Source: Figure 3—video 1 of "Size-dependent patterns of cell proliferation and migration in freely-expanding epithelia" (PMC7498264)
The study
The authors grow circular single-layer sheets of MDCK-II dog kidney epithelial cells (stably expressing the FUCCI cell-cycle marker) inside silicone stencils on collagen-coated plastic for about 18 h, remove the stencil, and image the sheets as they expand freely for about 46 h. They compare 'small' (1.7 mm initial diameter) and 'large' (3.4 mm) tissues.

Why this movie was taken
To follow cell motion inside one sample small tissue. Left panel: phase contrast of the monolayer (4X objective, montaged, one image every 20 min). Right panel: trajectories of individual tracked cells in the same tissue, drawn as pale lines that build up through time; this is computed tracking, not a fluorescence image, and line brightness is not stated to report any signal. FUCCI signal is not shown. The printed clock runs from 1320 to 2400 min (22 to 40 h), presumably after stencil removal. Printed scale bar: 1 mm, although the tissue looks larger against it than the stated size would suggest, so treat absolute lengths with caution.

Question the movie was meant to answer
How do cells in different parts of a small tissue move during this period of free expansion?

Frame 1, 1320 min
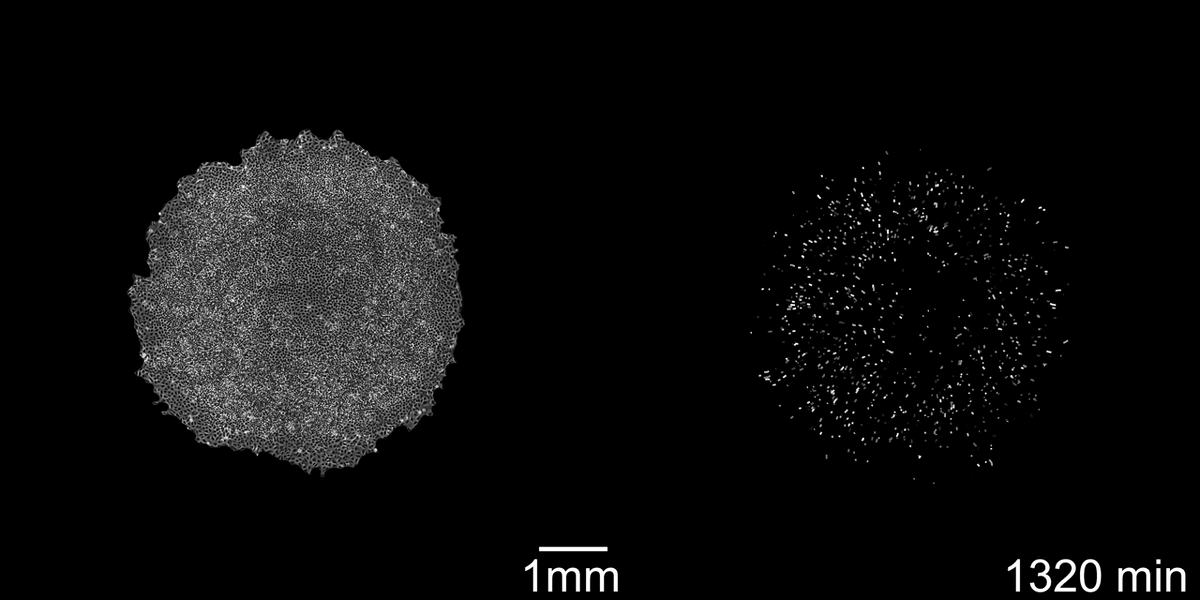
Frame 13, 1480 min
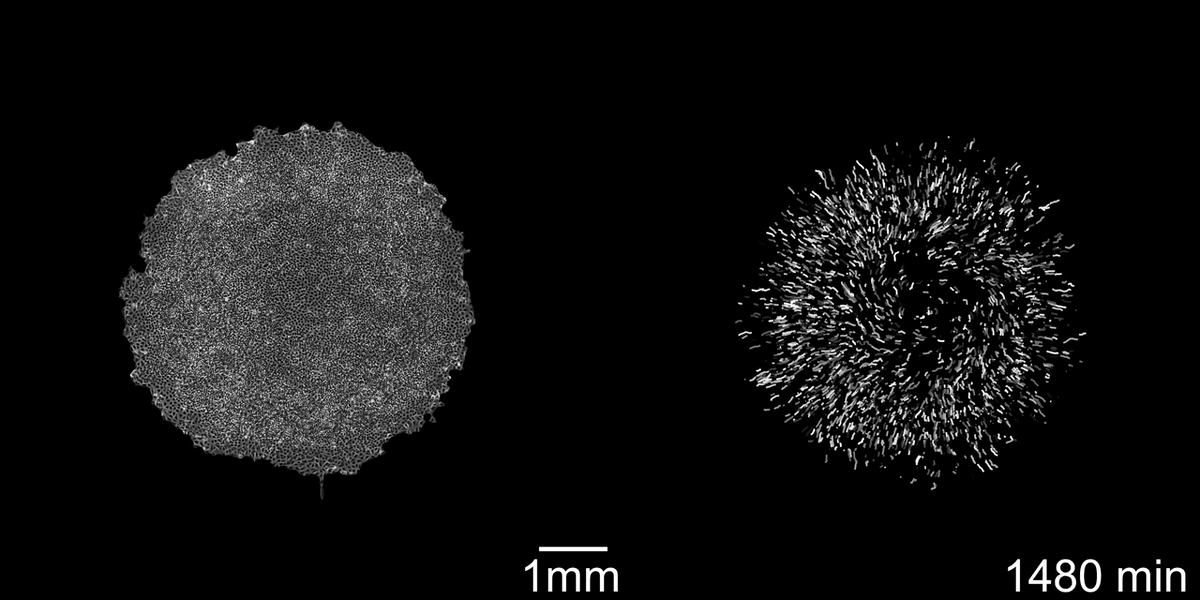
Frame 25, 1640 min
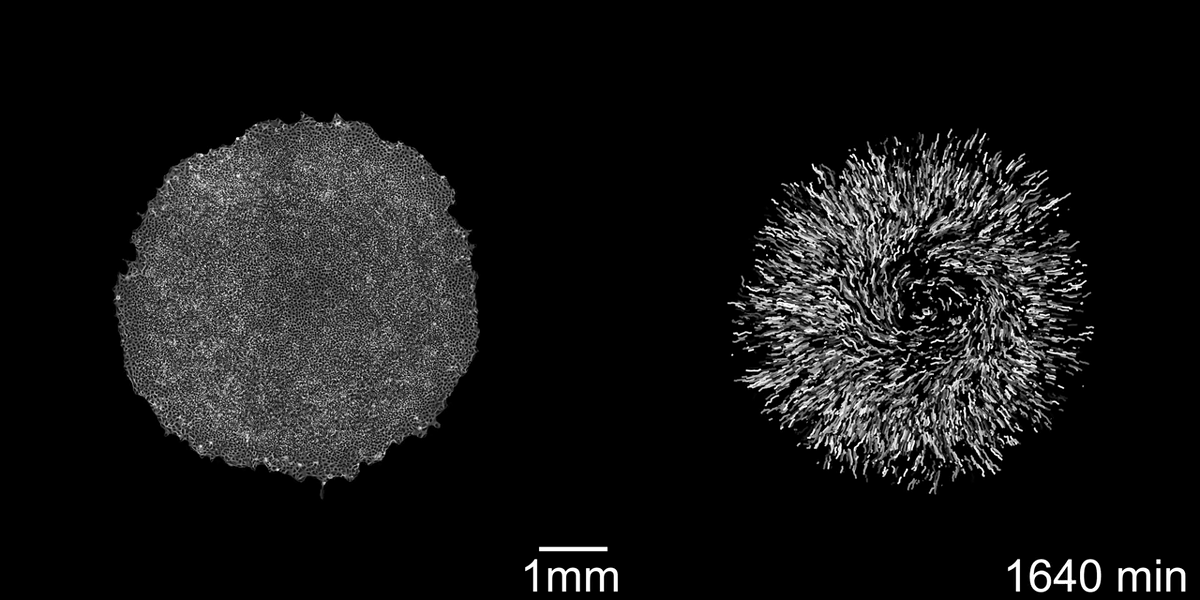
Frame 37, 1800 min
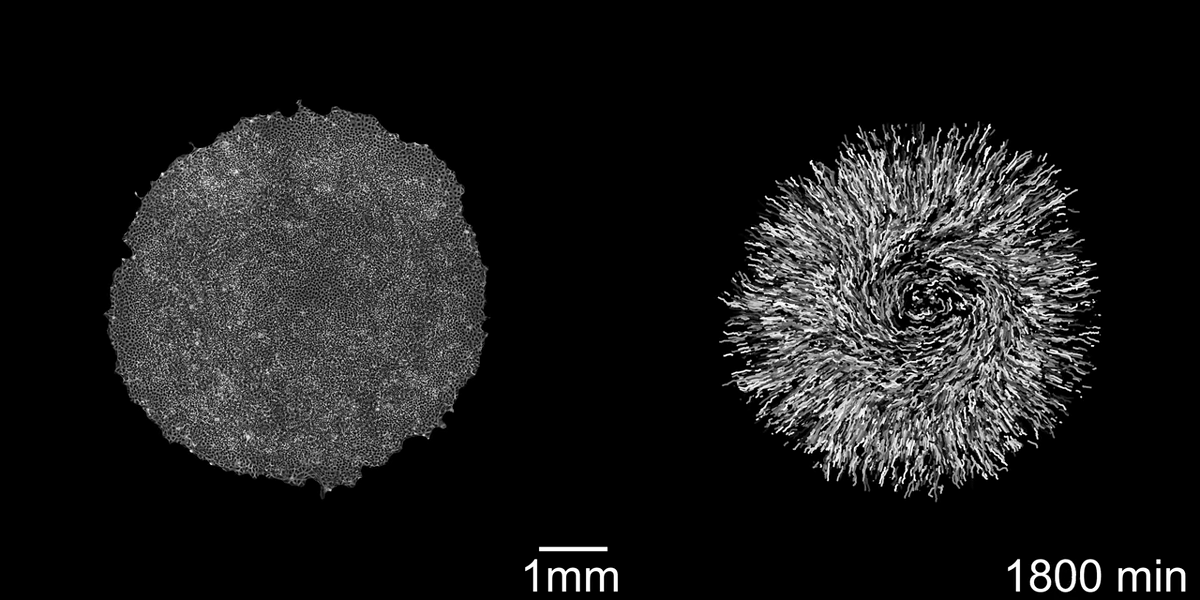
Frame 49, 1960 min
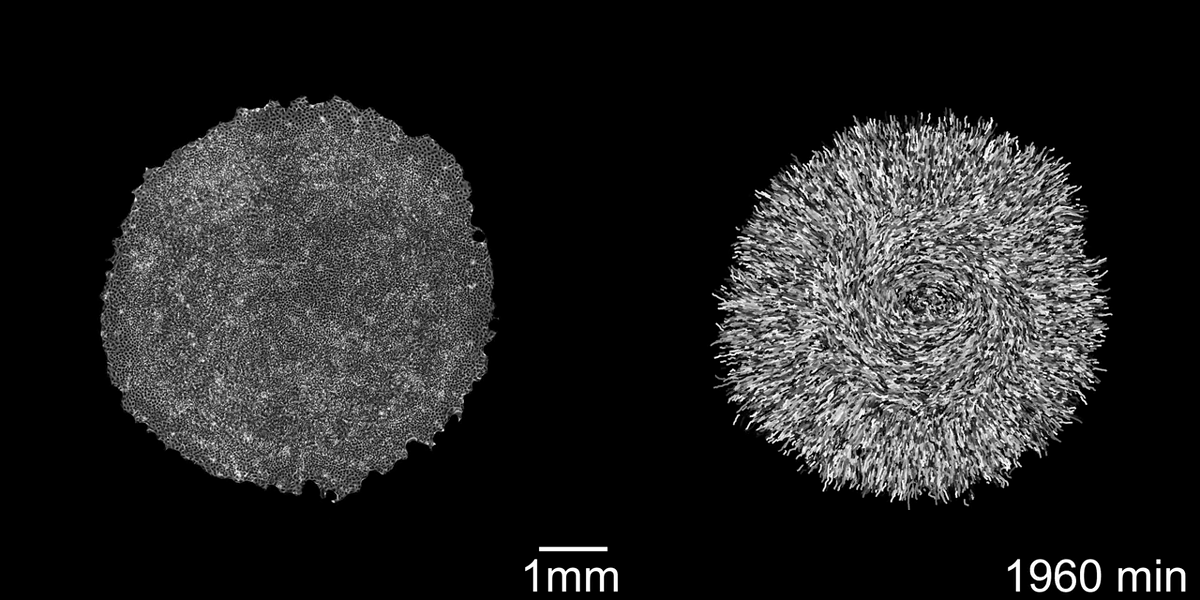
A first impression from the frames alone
A single central vortex lasts about 18 h in a freely expanding sheet. Tracks show one clockwise circulation around a nearly fixed axis while the edge moves outward. The independent track restart at about 1820-1860 min reproduces the axis and handedness. From other work, coherent rotation is best known in confined epithelia, where the boundary turns motion back on itself. Here the edge is free, so the boundary cannot be the direct cause. The inner tissue may confine itself, with the outer belt acting as a soft wall, and polarity-velocity feedback may sustain the flow; both ideas are guesses. One tissue cannot show how common this is.

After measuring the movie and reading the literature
Centre of a spreading cell sheet slowly turns
While the edge of one small round sheet of kidney cells spreads outward, the middle turns slowly clockwise as a single vortex for the whole 18-hour film, which is what the authors made the movie to show and already report across many tissues.

The cause of the vortex is untested in everything I could open: no experiment here changes polarity, adhesion or traction. What is seen is firm for one tissue. Velocimetry on the phase panel alone finds the core turning clockwise in 9 of 9 two-hour blocks from 22 to 40 h, with 99-100% of windows of one sign about an axis fixed within about 8 pixels. The rim moves outward without turning, which excludes stage rotation, and synthetic rotations are recovered with the right sign and size.

The same tissue in Figure 1 video 1 shows the printed bar overstates lengths by about 1.6. Corrected, the core moves at 13-21 um/h out to about 0.65 mm and hardly turns beyond 1.2 mm. Over 18 h it makes a partial turn: about 60 degrees at 0.28 mm, 28 at 0.64 mm.

Among other round tissues, 2 of 3 have a vortex, one counterclockwise and one clockwise, and one large tissue has none clearly above the null. So a vortex is not inevitable in these films.

On mechanism, the first reader is right that a free, non-rotating edge cannot directly turn the motion back. Both proposed causes stay open. Tracked from release in the same tissue, core rotation is already coherent at 12 h while radial flow is highest, against a strict wall; yet it strengthens to 18 um/h as radial flow falls to 1 um/h at 30 h, as an enclosing belt would predict. Low central density may permit the motion.

The source paper already has the main finding. It names the vortex in the abstract, cites this video, finds about even handedness in 68 tissues, and proposes polarity-flow feedback. Figure 3 and its supplements plot vorticity, displacement, timing, size and density; Figure 6B plots vortex power. Figures 1, 2, 4 and 5 were also opened. One mismatch is that Figure 3 supplement 1 describes radial displacement as rising smoothly, while I, like Figure 2, see it collapse in the core.

The nearest separate paper opened, on free T84 colonies, concerns tiny clusters whose rims rotate fastest. The remaining lead is late off-centre rotation in elongated sheets: clear in 1 of 1 8:1 tissue, weak in 1 of 1 4:1 tissue, against a loose null. It would be another case of the paper's own effect.

Conclusion: real, carefully reported already, not new.

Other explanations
1) Stage, montage or track-drawing artefact: under 1%; excluded by a non-rotating rim, phase-only measurement and controls.
2) Outer belt or dense ring as a soft wall: about 0.25 as main cause, raised after a further test. In the same tissue at 0.2-0.6 mm, tangential speed goes 1.3, 4.3, 5.5, 10.1, 15.7, 18.1 um/h at 0, 6, 12, 18, 24, 30 h while radial speed goes 3.4, 15.1, 18.3, 11.4, 7.7, 1.0. Rotation is coherent at 12 h (95% one sign) with radial flow at its highest, against a strict wall, but it peaks when radial flow is nearly gone, in favour. Correlation in one tissue only.
3) Low central density lets core cells stay motile: about 0.5 as a permissive condition, compatible with the others; vortices sit in low-density regions in the paper. I did not measure density.
4) Fixed cell chirality: under 5%; both directions occur.
5) Relic of rotation inside the stencil: 0.05-0.1. At 0 h the best disc is 75-80% one sign, 3.7 um/h against a null 95% of 3.1, and the paper's example small tissue has positive core vorticity from the start, so a weak seed is not excluded.

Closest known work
PMC7498264 (source, opened): the same tissue and finding, with statistics and model; nothing is left as new for the main claim. PMC9943890 (opened, passages): freely expanding T84 colonies rotate persistently, both directions equally likely, but in tiny clusters (rotation lost near 60 um) with the rim faster than the core; it cites the source paper and MDCK micropattern work. PMC4831833 (opening lines only): stencil-released MDCK and MCF7 sheets, migration against geometry; no vortex in what was shown.

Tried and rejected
Fig 1 video 1 small tissue as replicate: rejected, same tissue. Printed bar: rejected here. Scale in Fig 1 video 3 also unsettled: its bar gives a 1.03 mm circle at 0 h although the ellipses are said to match the small circles in area, so speeds there may be about 1.6 times too low. Fig 3 video 2 was scaled at a guessed 9.5, then 11.6 um/px; speeds 8-11 or 11-14 um/h. The best-disc search alone gives false peaks in quiet tissue, so I required high sign agreement as well; Fig 3 video 2 exceeds its null only narrowly (for example 12.4 against 11.7 at 18 h) because the null keeps real speeds. My earlier wording that early rotation counts against the soft wall was too strong and is narrowed. A check failed on an import.

